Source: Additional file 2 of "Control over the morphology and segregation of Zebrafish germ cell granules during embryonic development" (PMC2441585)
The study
The authors film primordial germ cells in living zebrafish embryos during the first day of development. They follow the germ cell granules (structures containing Vasa protein) and test what cytoskeletal and granule components do in their shape and distribution.

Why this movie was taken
It is part of the description of granules around germ cell division, in 10 hpf embryos with no drug or knockdown mentioned. RNAs carrying the nos1 3'UTR direct the markers to the germ cells. Red: Vasa-dsRed, granules. Green: both farnesylated GFP (plasma membrane) and LaminB2-GFP (nuclear envelope), so the two share one colour; red over green can look orange or yellow. Single panel. The printed clock runs from 0 to 780 sec, about 10 s per frame. No scale bar is visible. Whether this file is confocal or epifluorescence is not certain; the paper used both.

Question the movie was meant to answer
Where are the granules in the cell around the time of division, and how does their position relate to the state of the nuclear envelope?

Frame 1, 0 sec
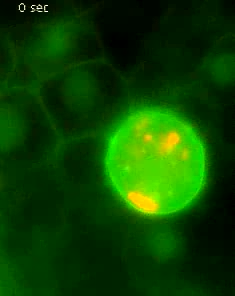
The bright sphere is a primordial germ cell, a future egg or sperm precursor, among somatic cells of a 10-hour zebrafish embryo. The nos1 3'UTR is known to stabilise RNAs in germ cells while somatic cells degrade them, which fits the faint membranes and nuclei of the neighbours. Vasa-dsRed marks the germ cell granules, RNA-protein assemblies that carry maternal factors thought to maintain germline fate. In interphase germ cells, they typically sit around the nucleus. At division the lamina disassembles and that perinuclear anchorage should be lost, so the movie asks where the granules go and how both daughters might receive them.

The cell now appears to be in mitosis. It is smoothly rounded, with no protrusions, and LaminB2 draws no nuclear rim: the signal fills the interior diffusely, as expected once lamins disperse into the cytoplasm. Farnesylated GFP shares this channel and the focal plane could miss a nucleus, so envelope breakdown is a strong inference. The granules do not ring a central nucleus. One large elongated mass lies against the cortex, and several smaller granules gather toward the opposite side, leaving the middle clear. A spindle probably occupies that space, but neither it nor the chromosomes are labelled, so the exact mitotic stage is open.

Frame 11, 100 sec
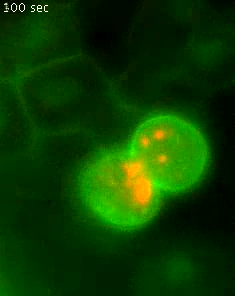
The germ cell has entered cytokinesis, so it had most likely passed into anaphase. It is still round at 50 sec, elongates by 70, is indented by 80 and is a two-lobed pair by 100; the 60-sec image repeats the 50-sec one, so the onset falls between 50 and 70. An actomyosin ring, positioned by the anaphase spindle, probably drives this constriction, though neither is labelled. Whether the cytoplasm is fully separated cannot be told; abscission usually comes much later.

The large Vasa mass goes from the cortex to beside the furrow, where it sits with a second cluster, mostly in one daughter. Much of this comes from the cell changing shape around it: the mass shifts by only about 15% of a cell diameter while that daughter's pole extends past it. Flow or rotation could add to this. The other daughter holds at least three small granules, so both inherit Vasa, but unequally in this plane.

Granules appear mid-cell at 70 sec as the large mass blurs, so focus has shifted. A real move is also possible: in the study's companion movie with labelled microtubules, granules lie around the spindle and gather over its midzone as the cell elongates.

Neither daughter shows a LaminB2 rim, so the granules are being partitioned before visible envelope reassembly.

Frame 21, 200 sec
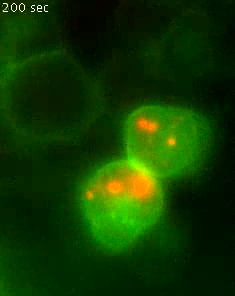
The daughters have completed most of the constriction, and Vasa inheritance is strongly unequal in this plane. A bright farnesylated-GFP boundary, where two membranes probably overlap, now separates them, although a thin cytoplasmic bridge could persist. The large granule stays in one daughter beside that boundary, with no visible transfer across it. The neighbouring cluster separates from it by about 130 to 150 seconds and is a compact body by 200. Granules in the sister blur and sharpen again, so focus prevents a reliable count.

LaminB2 probably starts to gather first in the granule-rich daughter. Her interior is even until about 150 seconds, then a brighter patch appears by 180 on the side of the granules away from the boundary, and it stands out more at 200. Lamin recruitment to chromatin fits, but there is no rim, and out-of-focus membrane could contribute. The sister shows no such patch yet.

A somatic neighbour does the reverse: its LaminB2 nucleus fades at 110 to 120 seconds and the cell is round by 200, while another neighbour keeps its nucleus. It is most likely entering mitosis, which shows that this marker can report loss of a nucleus here.

Both daughters also deform: the granule-rich one bulges away from the furrow by 120 seconds and its sister loses its roundness from about 150, probably through uneven cortical contractility and pressure.

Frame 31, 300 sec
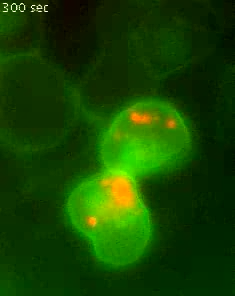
The granule-rich daughter is probably reforming her nucleus, ahead of any clear sign in her sister. Her LaminB2 zone is central when she is nearly round at 230 seconds and persists to 300, with no closed rim. At 240 to 260 her Vasa granules form a cap over the side of the zone facing the daughter boundary, so some may already border the new nucleus. By 280 the cap resolves into the large mass and smaller granules; focus changes prevent calling this fusion or fission.

In the sister, a diffuse bright zone appears beside the boundary from about 260 to 270 and strengthens by 300, opposite most of her granules. It could be a nucleus beginning to reform, although membrane overlapping at the boundary could also brighten this place.

Both surfaces are strongly dynamic. The granule-rich daughter withdraws her earlier bulge by 230, extends a tapered lobe at 250 to 260, draws in to an oval at 270, and by 290 to 300 has a new rounded lobe with a waist. Repeated extension and retraction resemble the blebbing of migrating zebrafish germ cells, but late-cytokinesis blebbing would look similar. The lobes lie away from the division site and hold no large granule; the Vasa mass remains beside the boundary, perhaps because it is bulky or tethered.

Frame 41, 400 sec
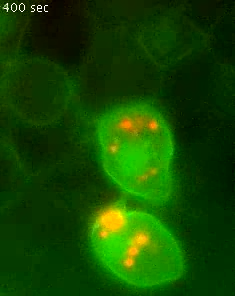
The daughters are probably rebuilding their nuclei while they draw apart. In the sister, the LaminB2 zone separates from the boundary by 340 seconds and is near the cell centre by about 370. The zone itself hardly shifts; her cell body extends past it toward the division site, bringing small granules into view on that side too. A persistent zone clear of the boundary weakens the overlapping-membrane explanation and favours LaminB2 gathering in a reforming nucleus, although no sharp rim shows yet. The granule-rich daughter keeps her bright region between the large mass and a row of smaller granules. This row, blurred until about 350, resolves into three distinct bodies by 400; focus could account for that, so fragmentation is unproven. Granules may thus be regaining perinuclear positions, by an unlabelled mechanism.

The large mass stays near the division site and reveals no transfer. Its daughter's lobe keeps changing shape, then merges into a smooth oval by 380 to 400, and remains largely granule-free. The broad contact narrows to a faint strand at 400, possibly the intercellular bridge or a membrane tether, so abscission is not established.

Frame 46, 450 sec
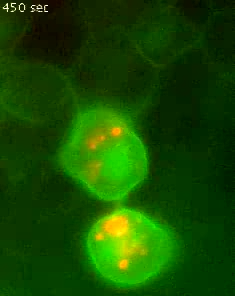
The sister is most likely regrowing its nucleus. Its central LaminB2 zone persists through every shape change and by 450 seconds is a more compact, rounded body with a clearer edge, as expected when lamins are imported after division. No closed rim is resolved, so envelope completeness is unknown. Most visible granules lie along one side of this body and none clearly within it, consistent with perinuclear association, although the expanding nucleus could simply exclude them.

The sister's cortex remains active: the lobe near the division site retracts by 430, and a granule-free, pointed protrusion on another flank appears by 440 and blunts by 450. Local cortical tension or pulling on neighbours could cause this; actin is unlabelled.

A membrane-marked strand still links the daughters, thickest at 430 to 440, which supports an intercellular bridge over complete separation. The large Vasa mass stays at its base without visibly crossing. Its daughter rounds up, while its smaller granules appear to join and separate, probably partly through focus changes.

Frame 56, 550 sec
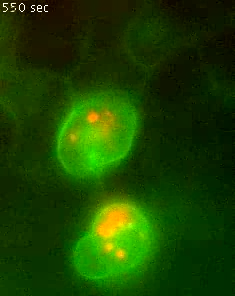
The daughters remain in late cytokinesis, moving farther apart while their cortices stay active. The membrane-marked link thins to a fine strand at 480 to 500 seconds and is barely detectable by 550. This fits a stretched intercellular bridge, but it could also have left focus, so abscission is unproven.

The sister extends two protrusions by 470, replaces them with a granule-free lobe on another flank by 500, and is a smooth oval by 530. Such rapid turnover resembles blebbing, probably driven by pressure and local cortical weakness. The granule-rich daughter is round until 480, then elongates and by 550 carries a large rounded lobe, again without visible granules.

The sister's LaminB2 zone is rounded at 500 but then less distinct, with a bright patch toward the division site, so its nuclear edge is still unresolved. Her granules stay mainly on the far side of it. In the other daughter, the large Vasa mass lengthens and, with two small granules, borders a rounded area that may be the nucleus. No granule visibly crosses between daughters.

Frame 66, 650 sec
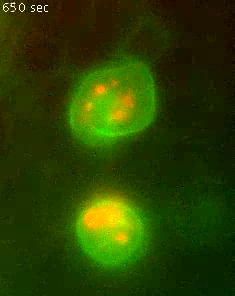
The sister is probably restoring the interphase arrangement of granules around a reforming nucleus. Several granules come into view by 580 seconds, and by 650 at least five flank a rounded central LaminB2 zone on several sides, rather than mainly its far side. Focus and a change in Vasa display level at 580 probably add to this apparent spread. LaminB2 still resolves no closed rim, so attachment to an envelope remains an inference.

A fine membrane-marked strand still joins the daughters at 560 to 570, weakens by 590 and is not distinct at 650; abscission remains unproven. The bright patch at the sister's edge lies where this strand meets her and later blends into a bright membrane arc, making it more likely bridge remnant or folded membrane than nucleus. The sister moves farther away and forms a blunt, granule-free corner on her far side.

The granule-rich daughter goes through rapid bleb-like cycles. Her lobe is resorbed by 580, a small rounded one appears at 590 and merges into the cell by 600, another stands out on a different flank at 610, and she is round by 620 to 650. Each cycle takes only 10 to 20 seconds, and the lobes contain no clear granules. Her large Vasa mass still faces the division site, preserving the unequal inheritance.

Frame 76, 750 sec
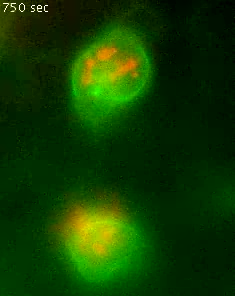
The sister increasingly shows the granule arrangement expected around an interphase nucleus. At 660 to 670 seconds her Vasa granules form an arc around the central LaminB2 zone; at 680 only one pair is sharp, but by 690 to 710 granules lie on several sides again. At 730 three large granules are sharp, one of them in front of the middle of the cell, and at 750 elongated groups border the zone on three sides, leaving the side toward the division site open. Such changes between focal planes support a shell of granules around a reforming nucleus. LaminB2 still resolves no closed rim, so envelope attachment remains unproven, and the elongated groups could be neighbouring granules overlapping.

The sister's bright patch facing the division site persists, and a very faint strand seems to extend between the daughters at 680 and 720, close to the limit of detection, so abscission remains open. Her cortex is active too: a granule-free lobe swells on her far side at 740 and is smaller by 750, when another extends toward the division site.

The granule-rich daughter bulges at 670 and is angular by 720. Her large Vasa mass looks diffuse at 730 to 750, but her membrane blurs too and the Vasa display level drops at 730, indicating defocus rather than granule dispersal.

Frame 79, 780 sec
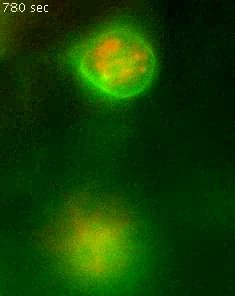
The sister most likely ends the movie with her granules back around a reforming nucleus, close to the interphase arrangement. At 760 to 770 seconds her Vasa granules form a horseshoe around a rounded central LaminB2 zone. By 780 granules also lie on the side toward the division site, which had been open, with fainter signal across the middle. This fits a shell seen at changing focal levels, though cell rotation or granule movement could contribute. LaminB2 never resolves a closed rim, so the movie supports segregation without a visible envelope and later perinuclear gathering, but not the timing of attachment.

Her cortex is still active: the granule-free lobe toward the division site is drawn in between 760 and 780, and a faint bulge appears on one flank at 780, probably through local contractility and pressure.

The granule-rich daughter leaves focus, so her granules and nucleus cannot be judged. No strand is distinct at the end, but abscission remains unproven.

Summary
A primordial germ cell must divide while passing its Vasa granules, thought to carry maternal germline factors, to both daughters. At 0 sec the cell is round, with LaminB2 diffuse and no nuclear rim, so the envelope has most likely broken down for mitosis. One large granule mass lies at the cortex and smaller granules lie mainly opposite. The cell elongates between 50 and 70 sec, furrows by 80 and forms two lobes by 100, probably through an unlabelled actomyosin ring. Both daughters receive granules, but one keeps the large mass near the division site. From about 120 sec both daughters change shape repeatedly, probably through cortical contractility and pressure, and they draw apart from about 400, linked at first by a membrane-marked strand. LaminB2 probably gathers first in the granule-rich daughter, from about 180 to 200 sec. In the sister it appears beside the boundary from about 260 to 270, is central by about 370 and more compact by 450. Her granules flank this probable nucleus by 650 and form a horseshoe around it by 760 to 770. The granule-rich daughter ends out of focus.

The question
The movie answers this partly. While no nuclear rim is visible (0 to 100 sec), the granules lie away from any perinuclear ring, at the cortex and in scattered groups, and are partitioned in that state. As LaminB2 gathers, granules lie beside it: capping one side of the zone in the granule-rich daughter at 240 to 260 sec, next to it in the sister at 370 to 450, and on several sides of it at 650 and 760 to 770. This supports loss of perinuclear position during division and its return as the nuclei reform. A somatic neighbour whose LaminB2 nucleus fades at 110 to 120 sec before it rounds up shows that the marker can report envelope loss here. The movie includes no interphase stage of the germ cell before division, LaminB2 shares its channel with the membrane marker, and no closed rim ever resolves. Envelope breakdown, reassembly and granule attachment are therefore inferred, and their order cannot be timed.

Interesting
1. The large Vasa mass passes to one daughter. This could give the sisters different doses of maternal factors, or be chance partitioning of one bulky body. The inequality is clear in this plane, and the largest granules also go to one daughter in the study's companion movie of another division, but total inheritance is uncertain. Volumetric imaging of many divisions, with both sisters followed for Vasa level and fate, would test it.

2. The mass passes from the cortex to beside the furrow, partly because the cell extends past it, then stays facing the division site until at least 650 sec. In the companion movie with labelled microtubules, a large granule likewise settles beside the midzone bundle that links the daughters. Midzone microtubules or cortical flow might hold the mass here, though simple bulk could suffice. Confidence is moderate for the position and low for the mechanism. Labelling microtubules and actin, then acutely disrupting each, would help.

3. Both daughters push out lobes free of visible granules while probably still linked, and some come and go within 10 to 20 sec. This could be late-cytokinesis pressure release or an early return to migratory blebbing. After germ cell division, membrane-cortex linkers are known to gather at the cleavage plane and make the opposite side prone to bleb (PMC8260996), which fits many, but not all, of these lobes. The shape changes are clear; their cause is not. Actin, myosin and linker reporters, with altered guidance by the chemokine Cxcl12, could distinguish these.

